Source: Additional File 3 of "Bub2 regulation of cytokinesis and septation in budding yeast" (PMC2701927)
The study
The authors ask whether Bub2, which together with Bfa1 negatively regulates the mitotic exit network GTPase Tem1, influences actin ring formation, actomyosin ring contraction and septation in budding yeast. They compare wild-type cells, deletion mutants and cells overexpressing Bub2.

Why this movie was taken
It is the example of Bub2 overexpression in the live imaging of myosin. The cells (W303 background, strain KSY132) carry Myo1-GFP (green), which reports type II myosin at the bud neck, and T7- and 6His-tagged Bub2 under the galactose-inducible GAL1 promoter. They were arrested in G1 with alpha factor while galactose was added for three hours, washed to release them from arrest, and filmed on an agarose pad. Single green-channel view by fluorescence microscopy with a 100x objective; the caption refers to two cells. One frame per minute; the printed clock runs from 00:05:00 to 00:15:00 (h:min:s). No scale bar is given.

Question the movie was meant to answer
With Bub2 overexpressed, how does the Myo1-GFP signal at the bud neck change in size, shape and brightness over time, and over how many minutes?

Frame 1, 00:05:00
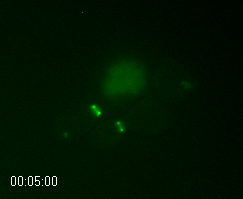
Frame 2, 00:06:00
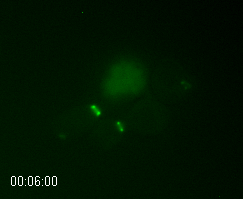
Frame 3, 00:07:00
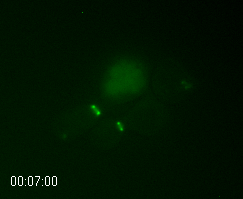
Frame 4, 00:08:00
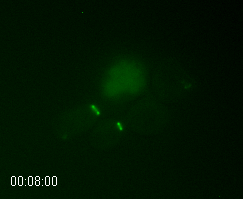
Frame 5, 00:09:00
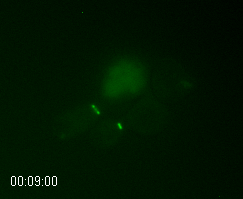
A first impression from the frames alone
Myo1 is lost from an open ring for several minutes before any narrowing. Seen: the paired Myo1 spots keep their spacing from 00:05:00 to 00:09:00 while the ring falls to roughly 40% of its starting signal (estimate in the notes). The neighbouring ring, exposed to the same light, kept its total while it first narrowed. Established: myosin usually leaves the yeast ring mainly during contraction, and a septin-tethered pool held by Bni5 can leave earlier. Inference: in this cell two Myo1 pools may leave in turn, a loosely held one before contraction and a contractile one during it. High Bub2 might lengthen the interval between these steps by delaying mitotic exit signalling. The second cell was probably filmed too late to show whether it did the same. Focus or tilt remains an alternative.

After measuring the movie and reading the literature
One yeast myosin band thins before closing
In one of two dividing yeast rings filmed, the myosin collar at the neck thinned and lost about half or more of its glow while its diameter barely changed, and only then closed; this fits a known early-leaving myosin pool, but the cause was not tested and nothing ties it to Bub2.

The tests that would establish the cause could not be run: no Bni5, septin or spindle marker, no z-stack or FRAP, and no movie of this strain without galactose. What can be judged is the shape and brightness of two rings.

Budding yeast closes a ring containing the myosin Myo1. In 1 of 2 rings here, dimming comes before closing. From 00:05 to 00:09 ring A falls to 38% of its fitted signal (43% by aperture) while its length goes only from 8.85 to 8.52 px; clear narrowing starts in the next frame. The first reader missed that the band also thins along the mother-bud axis, from sigma 1.83 to 1.11 px. Its flanks keep 25-33% of their signal, its centre 57%. Ring B also loses flanks first, but narrows at the same time, so it does not repeat the separate phase.

Display rescaling and drift are excluded. Bleaching contributes: corrected by fading spots of unknown nature, A still falls to 46%, whereas B holds 94% one frame earlier. Strong simulated defocus does lower the fitted total, but with a blur that is not seen; tilt leaves it unchanged. Fluorescence in A's compartment more than doubles over local background during the loss while a ringless cell stays level. This suggests release, but the amounts do not balance and the compartment stays level while the ring fades further. Closure along the unseen optical axis cannot be excluded.

The controls give 0 of 2 clean repeats. The bub2-delete ring halves while shrinking 16%; the wild-type ring stays level while shrinking 12%, against the reading. Both start near contraction onset, so neither tests the earlier period. Nothing ties the event to Bub2, and the paper finds that this construct speeds contraction and calls it dominant negative.

In what I read, the paper scores diameter and time, not total signal or thickness; Figure 2 is its only Myo1 figure, and Figure 5 shows overexpressing chains without Myo1. The nearest paper opened, PMC12591035, gives a mechanism: Bni5 holds Myo1 on septins and leaves early, and peak Myo1 is 35% lower without it. A's loss is larger than that. Left as new is the order of thinning and narrowing in one ring; two older papers that might show it were unreadable.

I withdraw my draft's convergence of core amounts: at each ring's own onset they differ. My inference is ordinary remodelling, unusually clear in one ring. Summed z-stacks with septin and Bni5 markers, with and without galactose, would decide it.

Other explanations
1. Closure along the unseen optical axis: about 12%. For: one diameter, single plane. Against: does not predict axial thinning or faster loss from flanks. Cannot be excluded.
2. Bleaching as main cause: about 8%; a contributor is likely. For: fixed spots lose 28% by frame 5. Against: A still falls to 46% after correction while B at frame 4 stays at 94%; A's compartment brightens.
3. Focus change: about 6%. For: uncalibrated single plane; the tip spot in A's compartment fades; strong simulated defocus does lower the fitted total by 35-45%; the compartment could brighten by coming into focus. Against: the end blur that would come with it is absent.
4. Tilt as sole cause: about 3%. For: turning edge-on would thin the band. Against: total is unchanged in simulation.
5. A Bub2-specific effect: about 6%. For: the clean case is in this strain. Against: 1 of 2 rings in it, partial match in bub2-delete, no proper control.

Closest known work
Nearest: PMC12591035 (opened by passages). Bni5 links Myo1 to septins, starts leaving 10 min before septin remodelling, and peak Myo1 is 35% lower without it. Same: an early-leaving tether for Myo1. Differs: no axial thickness against diameter in the passages read, and its figures were not viewable. What is left as new: in one ring, the order thinning with loss, then narrowing.
PMC6193047 (opened): summed Myo1-GFP and septin intensities; splitting 4-5 min before contraction. Differs: says Myo1 density stays constant as the circumference shrinks.
PMC7710916 (review, opened): Bni5 then Iqg1 targeting; Myo1 organisation before and during constriction called unknown.
PMC8656427 (review, opened): myosin filaments in the middle zone of the transitional hourglass.
PMC1559645 (opened): hinge-deleted Myo1 rings (n = 15) fade without shrinking; wild-type rings contract to a point. Same: fading at open diameter; differs: mutant without contraction.
PMC11035697 (opened) and PMC8888506 (opened): nothing in the passages returned on Myo1 loss before narrowing.
Not readable at the ids tried: Wloka 2013 and Fang 2010, either of which could already plot this.

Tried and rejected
Withdrawn from my first draft: that rings with different starts converge on a set core amount. The similar values at A frame 5 and B frame 4 hold across 16 width choices (A at 91-95% of B), but those frames are at different diameters. At each ring's own onset (A frame 5, B frame 2) A's core exceeds B's for every choice, and near matched length A has less in total (2739 at 7.70 px against 3768 at 7.93 px).

Also withdrawn: that A's core is enriched. It rises or falls with the widths chosen (0 to 1577, or 2760 to 2434).

Full mass balance: the compartment gains about 2,200 counts against a ring loss of about 5,100, with any other share hidden by the bright body; only qualitative.

Rejected as sole causes: rescaling, drift, saturation, tilt, bleaching, focus. The first bub2-delete fits were spoiled by the timestamp and redone.

